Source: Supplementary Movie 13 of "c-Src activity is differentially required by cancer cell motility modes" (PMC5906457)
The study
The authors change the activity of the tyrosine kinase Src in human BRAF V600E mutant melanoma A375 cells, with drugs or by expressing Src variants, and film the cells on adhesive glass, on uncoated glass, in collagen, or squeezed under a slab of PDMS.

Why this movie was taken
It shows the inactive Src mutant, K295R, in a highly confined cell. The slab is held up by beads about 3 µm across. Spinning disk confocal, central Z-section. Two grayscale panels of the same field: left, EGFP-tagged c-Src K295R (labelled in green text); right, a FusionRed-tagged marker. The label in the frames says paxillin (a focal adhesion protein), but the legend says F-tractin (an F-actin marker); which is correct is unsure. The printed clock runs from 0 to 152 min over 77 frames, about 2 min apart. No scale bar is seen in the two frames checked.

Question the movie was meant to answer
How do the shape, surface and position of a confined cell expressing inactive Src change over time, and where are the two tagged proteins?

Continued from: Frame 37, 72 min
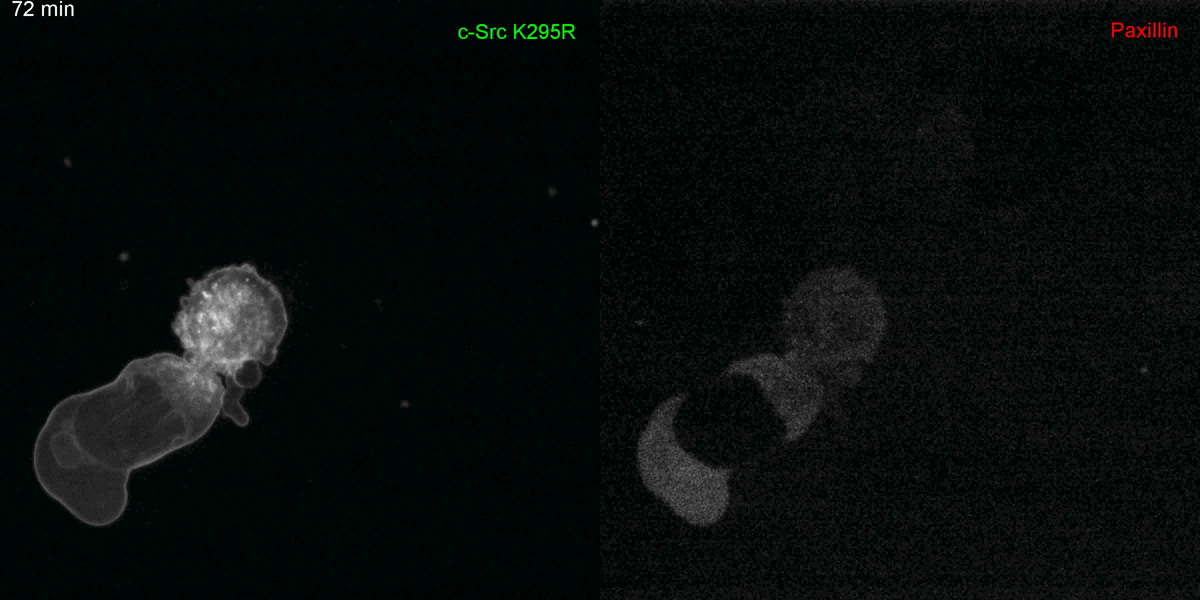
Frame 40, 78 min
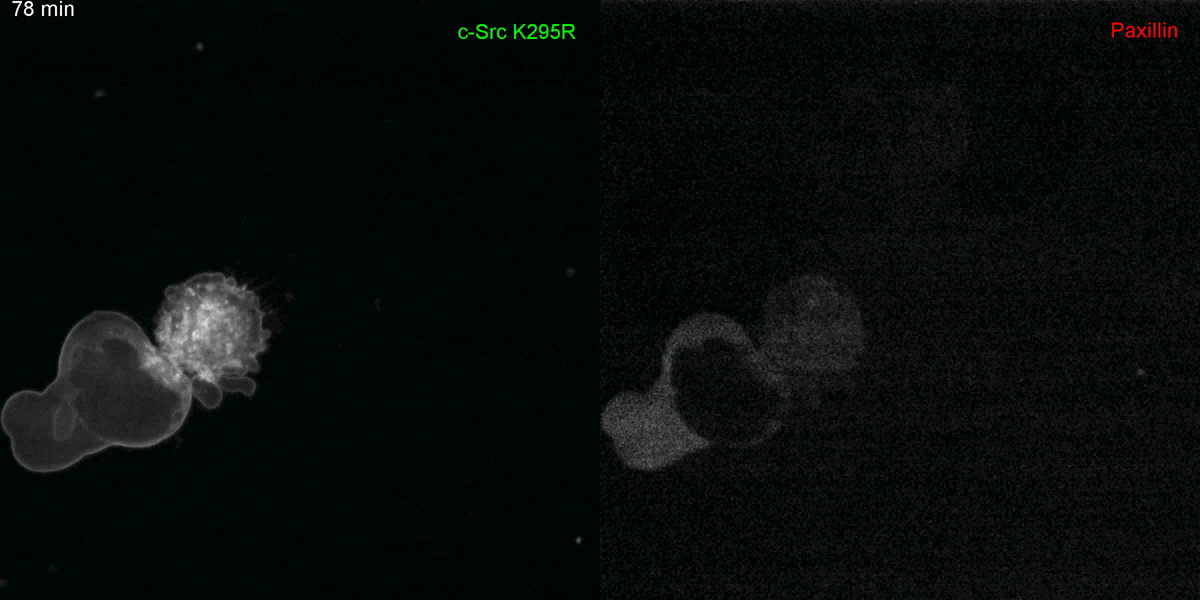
The cell now shortens from behind: the organelle-filled body moves toward the nuclear compartment by about a fifth of a nuclear length, while the nucleus hardly advances. Rear cortical contraction or tension across the neck probably draws the halves together. Fine Src K295R-positive threads trail from the withdrawing rear margin by 76 to 78 min, suggesting retraction fibres or membrane tethers at weak attachments, and small blebs return there, as expected if pressure persists.

Ahead, the protrusion swings rather than advancing steadily. Its cytosolic cap becomes a rounded lobe behind a shallow waist at 74 min, broadens around the nucleus at 76 min, then becomes a narrower, two-lobed front. The nucleus turns and rounds up, and by 78 min a FusionRed-filled arc along one flank joins the cytosol behind it to the cap. This weakens my plug idea: any blockage was partial or temporary.

Src K295R-rich organelles condense behind the nucleus near the neck. FusionRed remains diffuse, without adhesion plaques.

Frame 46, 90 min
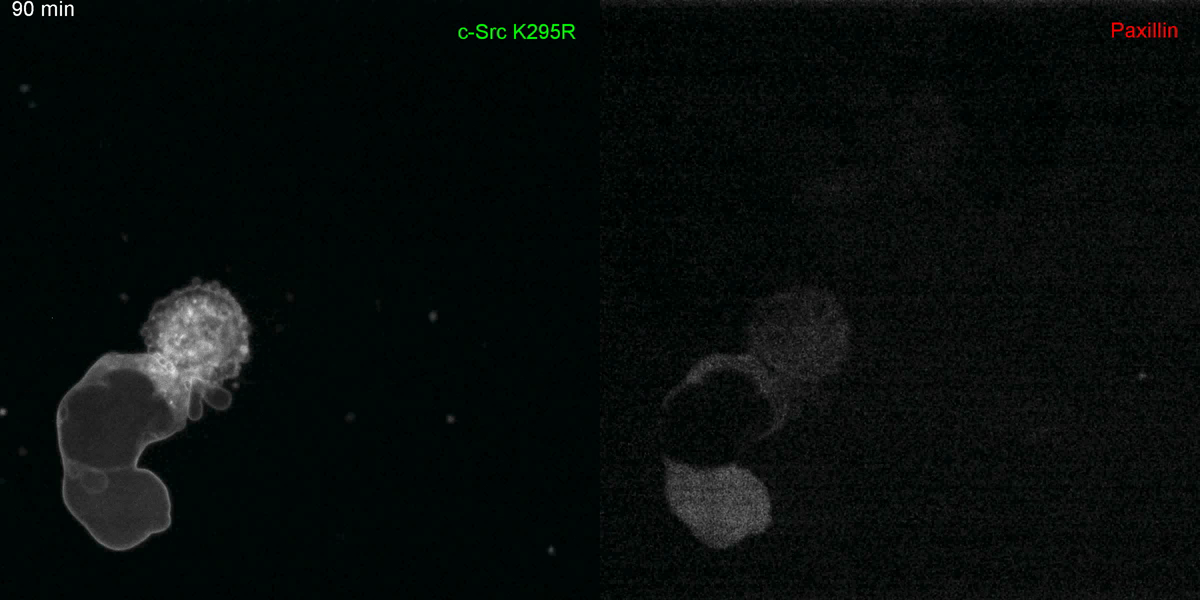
The cell keeps its nucleus in the protrusion and repeatedly reshapes the cytosol around it, steering the front rather than pushing steadily outward. The tip changes from a two-lobed front to a broad cap at 80 min, a taper at 82 min, a bulb at 84 min and a sideways lobe at 86 min. It then bends sharply, leaving the protrusion C-shaped by 90 min, probably as pressure opens new weak cortex while other stretches contract.

The nucleus wanders rather than advancing steadily: it moves outward at 80 min, partly returns, and ends only about a quarter to a third of its diameter from where it began. The body shifts by about a sixth at most, so any migration remains slow and indirect. FusionRed-filled cytosol flanks the nucleus at 82 and 86 min but is squeezed mostly ahead and behind at 80, 84 and 90 min, supporting an intermittent, leaky plug.

Src K295R-rich organelles fan out past the neck at 80 min but stay behind the nucleus. The Src K295R-outlined oval keeps changing shape yet mostly stays near the nuclear front, so a persistent internal membrane now seems likelier than a passing fold. FusionRed shows no plaques or cortical rim.

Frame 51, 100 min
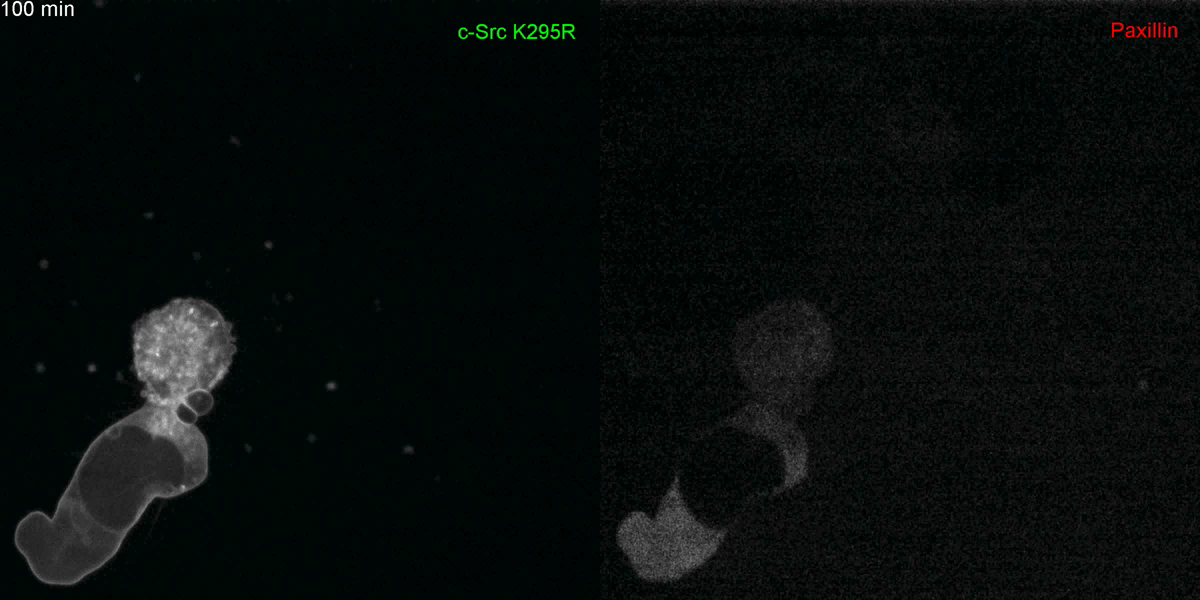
The cell turns its pressurised front into a longer, straighter protrusion, and from 94 min the nucleus and body move the same way, the best sign of slow migration so far. The C-shaped tip unbends at 92 min, then sweeps across to the opposite side as a tube that reaches the field edge at 96 to 98 min, so its full length is unknown. By 100 min it is shorter and wider, with a new side lobe, probably as contraction resumes.

The nucleus advances by roughly half its diameter, partly by swinging across until 94 min. It tapers into a constriction at 94 min, lengthens at 96 min and broadens again by 98 min, as expected of a deformable body squeezed through narrow cortex. The body follows mainly after 94 min, by only about a fifth of a nuclear diameter, and becomes smoother.

FusionRed-filled cytosol runs along one nuclear flank at 98 min, again suggesting a leaky plug. Two blebs beside the neck round up but persist, perhaps because their narrow bases limit return flow. Src K295R still marks bleb membranes and the organelles trailing the nucleus; FusionRed shows no plaques.

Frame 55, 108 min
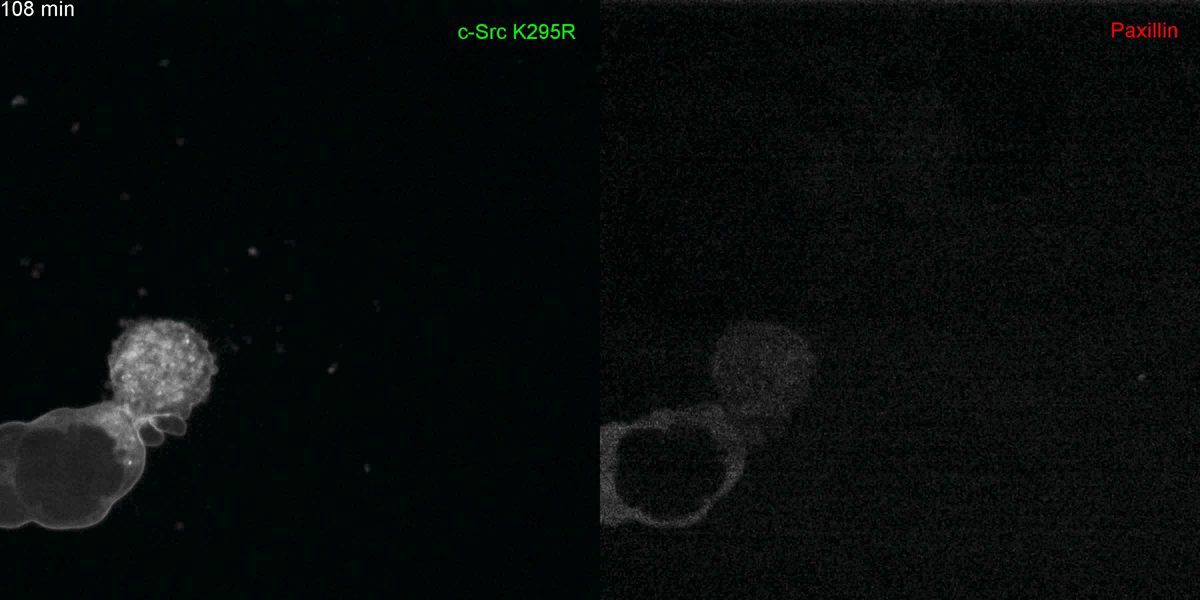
The cell swings its nuclear compartment around the neck while both halves keep moving the same way, which strengthens the case for slow migration. The nucleus advances by about half its diameter, mostly by 106 min. The body follows steadily by roughly a quarter, probably drawn along by rear contraction or tension across the neck.

The front keeps redirecting: a broad lobe bulges sideways at 102 min, a straight tube replaces it at 104 min, and the lobe reforms at 106 min. By 108 min the compartment lies nearly side-on to the body, and its tip has left the field, so total extension can no longer be judged.

The nucleus, indented at 106 min, becomes rounder as the compartment widens. FusionRed-filled cytosol now surrounds it almost completely, so it cannot be sealing off the front at this moment. The Src K295R-rich organelles behind it shrink to a wedge at the narrow neck. The blebs beside the neck change from spheres into elongated petals, perhaps reshaped as the neck pivots. FusionRed shows no plaques.

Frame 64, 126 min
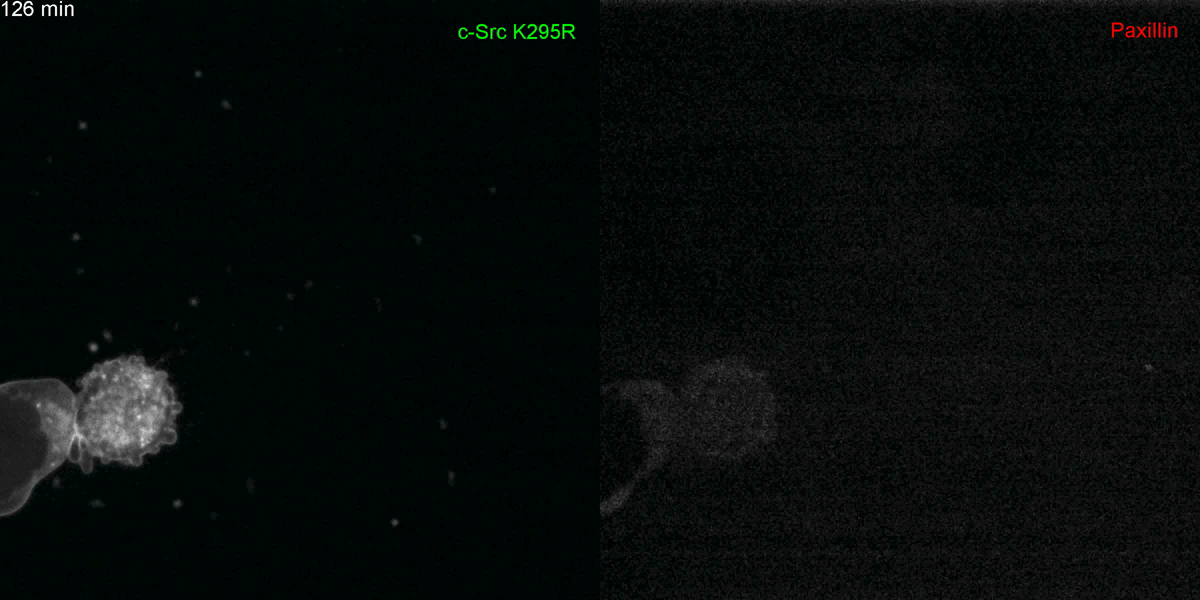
The cell keeps travelling as two joined halves: the organelle-filled body follows by nearly half a nuclear diameter, the clearest evidence yet of net, though slow, migration. It first moves toward the exiting nucleus, then, mainly after 114 min, slides around until the halves lie side by side, probably pulled by tension across a flexible neck. The nucleus passes partly out of the field, so its full advance cannot be measured.

The compartment remodels repeatedly, with a side lobe beside the neck at 112 min, a taper at 114 min and a round bulge behind the nucleus by 120 min. FusionRed-filled cytosol gathers there as a crescent, then extends along one nuclear flank by 126 min, again fitting an intermittent, leaky plug.

Blebs beside the neck shrink into narrow fingers, and bright Src K295R lines converge on it, suggesting membrane pleated by a tight cortical constriction. Small blebs crenate the body margin, so its cortex is probably still contractile. FusionRed dims, perhaps from bleaching, and shows no plaques.

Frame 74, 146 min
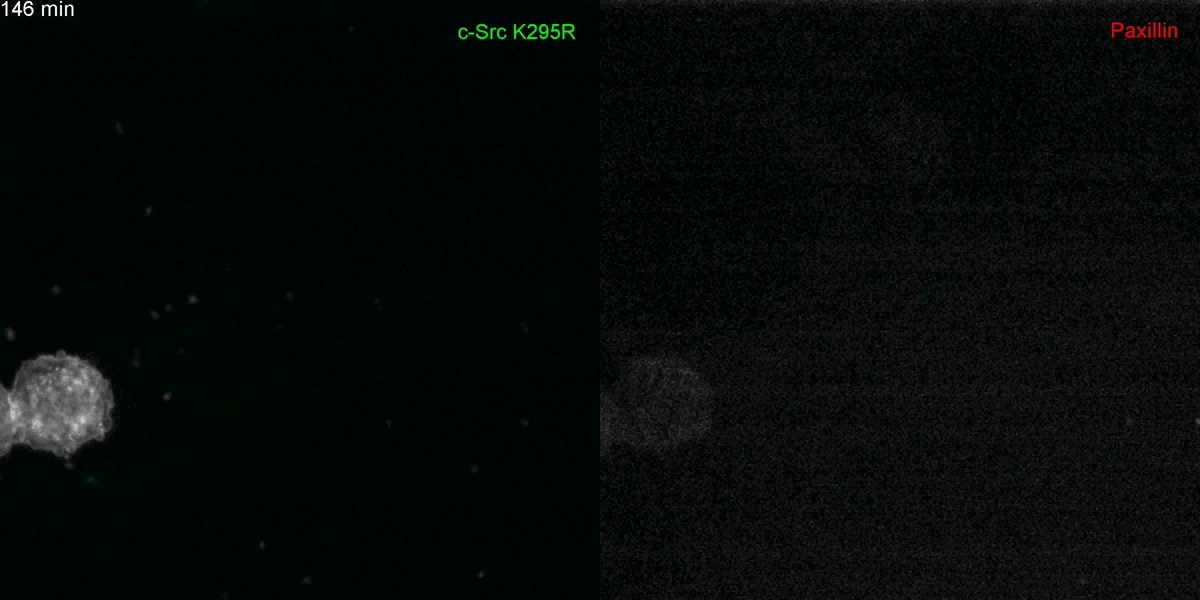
The cell keeps migrating as two joined halves, and the organelle-filled body now follows steadily rather than in bursts. It travels a little over half its own diameter toward the nuclear compartment's exit, its largest sustained advance so far. The nucleus has left view by 142 min, so whatever drives the front can no longer be seen. Because the two halves stay connected, the body is probably drawn along by tension across the neck, with rear cortical contraction helping.

The neck looks tight until 132 min, with a bleb pinched beside it. From 136 min the junction looks broader, and Src K295R-rich material occupies it by 146 min, so the constriction may be relaxing, although tilt could look similar.

The body's small blebs merge into or give way to broader, shallower bulges. At 142 min Src K295R forms a double contour along one flank, perhaps a flat bleb or folded membrane, and it is gone by 146 min. Faint threads at the rear suggest weak attachments. FusionRed is too dim to resolve plaques or cortex.

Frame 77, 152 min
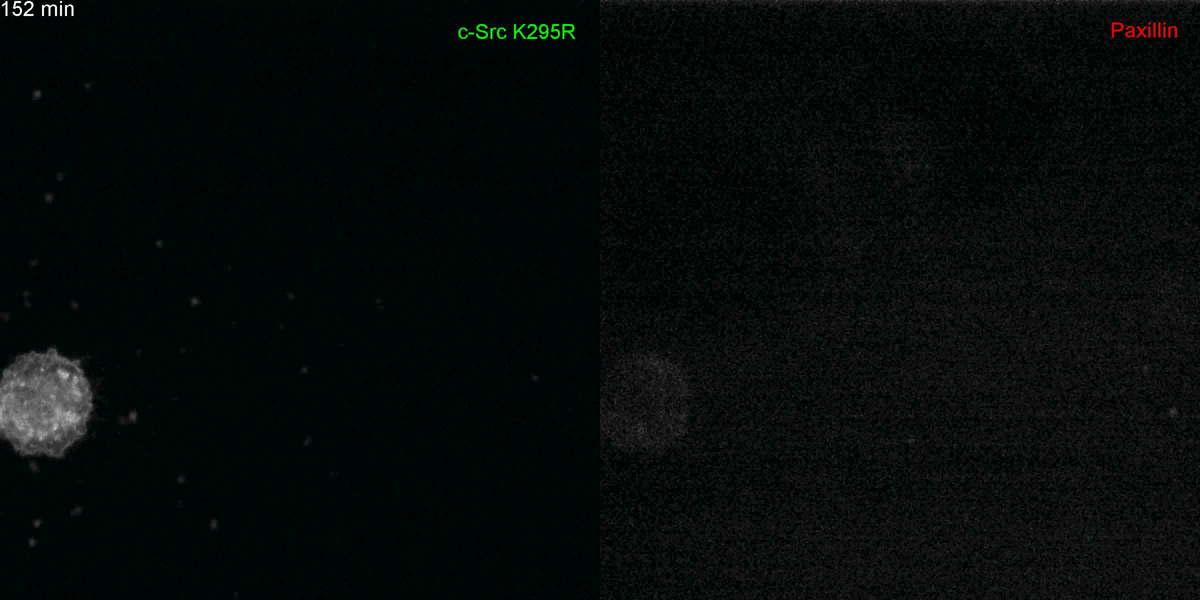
The cell ends the movie still migrating: its organelle-filled body follows the hidden nuclear half by about another fifth of its own diameter in 6 min, at a fairly even pace. The body stays nearly round, so it is probably being drawn along whole, by tension across the neck and rear contraction. The neck has left view by 152 min, so whether it was relaxing stays unresolved.

The margin smooths by 150 min apart from one small rear bud at 148 min, then small blebs return by 152 min, suggesting that the cortex still generates pressure. Fine Src K295R-positive threads at the rear again fit tethers at weak attachments. Src K295R-rich organelles, earlier densest near the neck, are now spread almost evenly through the visible body, with no further shift in this interval.

Overall, this cell blebs and slowly migrates while expressing inactive Src, with K295R on membranes and organelles throughout. Without a control cell here, and with endogenous Src possible, the mutant's effect cannot be judged. FusionRed never showed plaques or a bleb cortex. In the authors' other films, F-tractin brightens at the bleb edge, whereas paxillin in blebbing cells on uncoated glass fills blebs evenly and spares the nucleus, as here, so paxillin is the likelier marker.

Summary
This melanoma cell, flattened to about 3 µm, probably moves by pressure: myosin II contracts the actin cortex, and cytosol escapes as blebs where the cortex is weak. A rebuilt cortex then squeezes it back. Neither step was imaged directly; both are inferred from known bleb biology (PMC8253594).

From 0 to about 44 min the cell inflates and retracts large blebs on competing flanks, and its body barely moves. One bleb nears dominance at 44 min but is small by 54 min. A constricted tube replaces it; the nucleus tapers toward its neck by 52 min, enters by 54 min and is completely through by 58 min, leaving a rounder body filled with Src K295R-rich organelles. The nuclear compartment shortens by 68 min, then extends and swings repeatedly. The body follows modestly until about 90 min, then steadily, and fastest after 126 min. The nucleus is out of view by 142 min, and the body ends at the field edge, having travelled about two of its own diameters since 58 min.

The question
Partly answered. The cell changes from a rounded body with many blebs (0, 26 min) to two joined halves (58, 68, 100 min), and the organelle-filled half travels to the field edge by 152 min. Its surface keeps blebbing, with quieter spells. Src K295R marks the outer membrane, every bleb and a dense organelle pool. FusionRed fills the cytosol and blebs, spares the nucleus and shows no plaques or bleb cortex. In the authors' other films, F-tractin is brightest at the bleb edge, while paxillin in blebbing cells on uncoated glass looks as FusionRed does here. The printed label, paxillin, is therefore probably right and the legend wrong, so cortical actin was not imaged.

Specks on the substrate stay fixed, so the movement is not stage drift, although passive drift of the cell is not excluded. Front behaviour after 108 min is partly hidden. Single cells expressing wild-type or active (Y529F) Src, filmed under similar confinement, also trade large blebs, so that behaviour is not peculiar to K295R. One cell cannot show the effect of inactive Src.

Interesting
1. The nucleus passes the neck first (54 to 58 min) while most organelles stay behind. The separation is clear; its cause is not. Pressure may push the nucleus, or the cytoskeleton may pull it. Blebbistatin, LINC-complex disruption and centrosome or Golgi markers would help to distinguish these.

2. The nucleus may act as a leaky plug. FusionRed lies mostly ahead of and behind it at 68 and 100 min, but runs along its flank at other times. Confidence is moderate, since a central section can miss cytosol above or below. Photobleaching one side and timing recovery, with fast z-stacks, would test it.

3. Fine Src K295R-positive threads trail the withdrawing body (76 to 78 and 146 to 152 min), although no plaques are seen in this central section. Some leave faint spots that stay fixed as the margin withdraws, which suggests weak attachment, unless these are debris uncovered by the cell. They may be retraction fibres or membrane tethers. Their presence is fairly certain, their nature is not. Talin or integrin imaging at the ventral surface, and comparing adhesive with passivated glass, would test this.

